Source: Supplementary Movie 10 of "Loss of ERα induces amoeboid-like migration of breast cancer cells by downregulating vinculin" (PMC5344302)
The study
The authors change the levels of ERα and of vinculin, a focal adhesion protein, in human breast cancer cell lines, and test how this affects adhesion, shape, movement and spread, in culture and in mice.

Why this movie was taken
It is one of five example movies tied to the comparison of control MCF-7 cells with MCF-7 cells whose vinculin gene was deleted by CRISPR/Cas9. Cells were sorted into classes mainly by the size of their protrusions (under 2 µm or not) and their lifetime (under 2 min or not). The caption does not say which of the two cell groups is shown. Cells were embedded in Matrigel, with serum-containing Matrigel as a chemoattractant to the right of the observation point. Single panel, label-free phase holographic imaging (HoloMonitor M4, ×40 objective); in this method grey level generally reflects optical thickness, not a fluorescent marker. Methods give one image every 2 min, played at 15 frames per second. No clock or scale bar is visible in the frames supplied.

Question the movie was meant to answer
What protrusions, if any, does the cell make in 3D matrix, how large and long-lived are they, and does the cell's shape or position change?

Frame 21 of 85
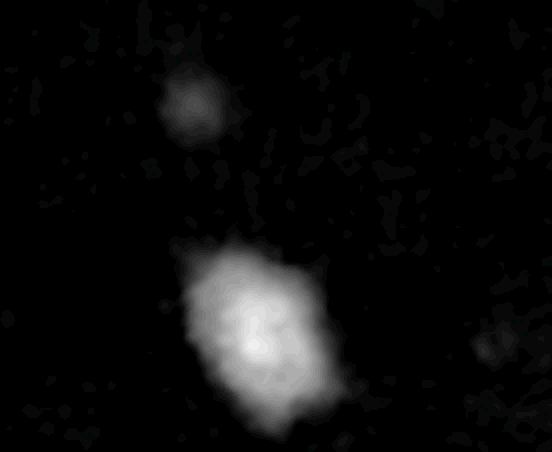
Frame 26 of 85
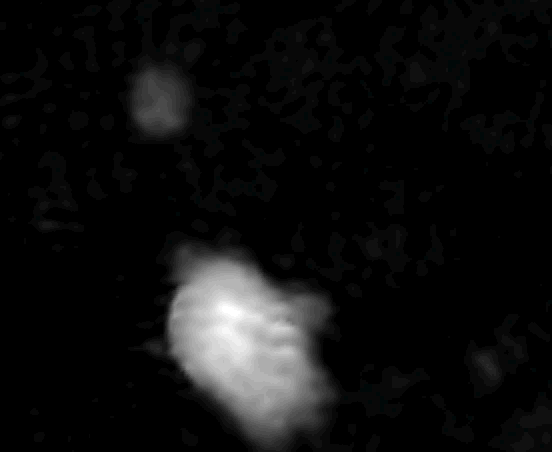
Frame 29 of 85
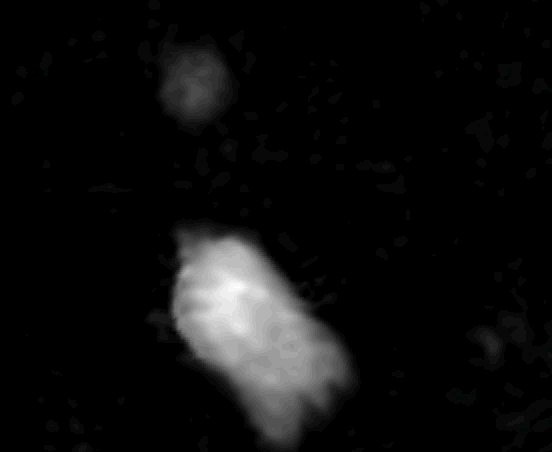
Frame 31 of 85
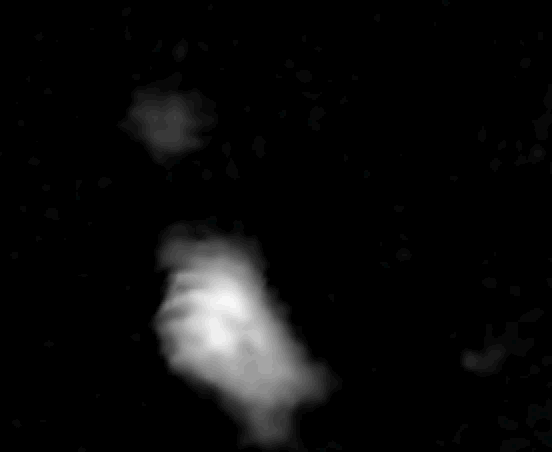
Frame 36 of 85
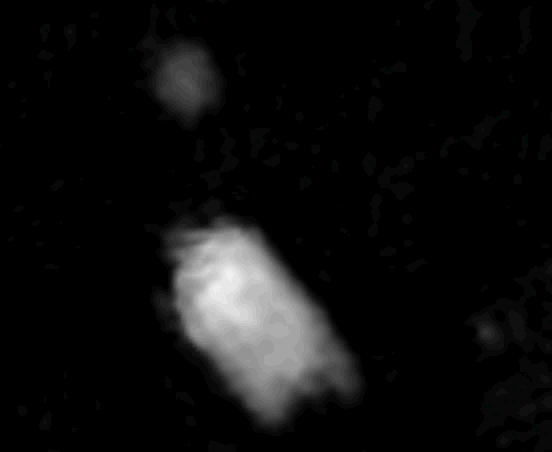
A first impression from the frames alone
The cell returns to one matrix site with successive serum-side protrusions. Seen: the notes treat the serum-side protrusions as separate events (corner at frame 20, lobes at 29 and 36, arm at 44 that collapses by 46, new arm from about 55-56). Judged by eye against the particle, these tips end at nearly the same place each time, within roughly a tenth to a fifth of the cell's width, although the tip shortens in between (47) and is not distinct at 53. Inference: the cell may be re-entering a track it opened in the gel, or reusing a residual adhesion or cortical actin site, a form of local protrusion memory. If so, the late 'new' arm is a return and the apparent lengthening of lifetimes could be stabilization of an already used site. Simpler alternative: an almost stationary body with a fixed corner will always place its tip there.

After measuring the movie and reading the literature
Arm tip lies on the cell's old edge
In one cancer cell, the serum-side arm keeps ending at about the same place, but that place was already a corner of the cell when the movie began, so it looks more like a corner that stays while the body draws back than a return to a remembered spot.

The first reader proposed that this MCF-7 cell sends successive serum-side protrusions back to one matrix site. What the claim most needs, an image of the gel or of adhesions, does not exist for this movie. The scatter test it named came out without support: tips scatter 9, 13 px in the matrix frame and 12, 12 px relative to the cell centroid (ratio 0.91, 95% 0.75-1.18, n = 58 frames).

The recurrence itself is real in this one cell. A tip at 35±5° is present in 58 of 59 usable frames from 20 to 81, with a scatter about a tenth of the core's width. It is not a string of separate visits: I count one clear collapse and return (frames 44, 46-47, 55) and one partial dip (36, 38-39, 44). Nor is it one site: a second tip about 60 px away dominates at frames 29-30 and 45-53 and is gone by about 60.

The same corner exists in 13 of 19 frames before the first claimed event. Of 58 later tips, 53 lie on the early outline (within 8 px) or inside it; five exceed it by more than 8 px. The upper-left end and lower-left bud go 56 and 40 px beyond. The thick core edge withdraws 29-42 px on the serum side. A second fiducial, the upper blob, agrees with the particle in 35 of 39 early frames and gives the same core shift.

The best reading is a corner that persists while the body shifts and thins. What holds it, adhesion or gel pocket, is untested. Against this reading: the one true cycle, the five tips outside, and the 36 px extension seen when frames are registered on the core. After frame 39 only one fiducial remains, so particle drift is not excluded there.

In other movies only outline memory could be measured. At lag 20 frames it is 0.10 and 0.08 in a pseudopod and a blebbing cell, 0.42 and 0.95 in the two stable classes, and 0.44 here. None of the 4 tests tip return.

The paper gives the class name, tracks, speeds and class fractions, not tip positions. The nearest relative is the substrate-fixed bump of walking Dictyostelium; for the memory reading, protrusion cycles with lasting matrix deformation and footprints. Several embedded beads and labelled laminin would settle it.

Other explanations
1. Return to a residual adhesion or gel pocket (protrusion memory), about 15%. For: 1 clear cycle, with tips (101,85) at frame 44 and (102,86) at 55. Against: 1 event; the place was already cell edge; scatter ratio includes 1; a second site takes over at times.
2. New outgrowth that only looks fixed because the particle moved, about 12%. For: core-registered +36 px; single fiducial after frame 39. Against: the blob and particle agree for 35 of 39 early frames and give the same core shift.
3. Imaging or registration artefact, about 8%. Stage jumps (16, 40, 51, 61-62) and fringes exist; frame 40 is shifted as a whole. The corner itself is well above noise at several thresholds.
4. Serum-directed steering: cannot be separated in one cell without a no-gradient control.

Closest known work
Nearest: PMC3212573 (opened): in walking Dictyostelium, pseudopods become bumps that stay fixed on the substrate, probably adhesion sites, while the body moves on. Same: fixed corner, moving body. Differs: organism, 2D, whole-cell advance. Left as new: only one MCF-7 example in Matrigel, without proof of pinning.
PMC6175826 (opened): MDA-MB-231 cells in plastic basement-membrane-like gels make protrusion-retraction cycles; matrix stays densified where protrusions had been. Nearest for the memory reading; there the matrix is imaged, here it is not, and tips do not clearly go beyond the old outline.
PMC8257581 (opened): MDCK cells are drawn back to their own footprints on patterned lines; whole-cell paths, not tips.
PMC9523704 (opened in part): protrusion forces in basement-membrane gels; passages returned do not address recurrence.
PMC5532237 (abstract in search only): cell geometry alone predicts bleb sites.

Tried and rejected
Regression of tip on body position: slopes 0.35 (x), 0.64 (y), intermediate, and biased upward by shared particle noise. Seesaw of A and B: correlation +0.28 in frames 20-59, no anticorrelation. Tip angle against core axis: -0.04 (20-60), 0.48 (63-85), not decisive. Lower-left bud as fiducial: scatter 14-18 px, unsuitable. My first report dismissed the upper blob as moving; that was wrong for 35 of 39 early frames and is corrected. Neighbour cell: moves, rejected.

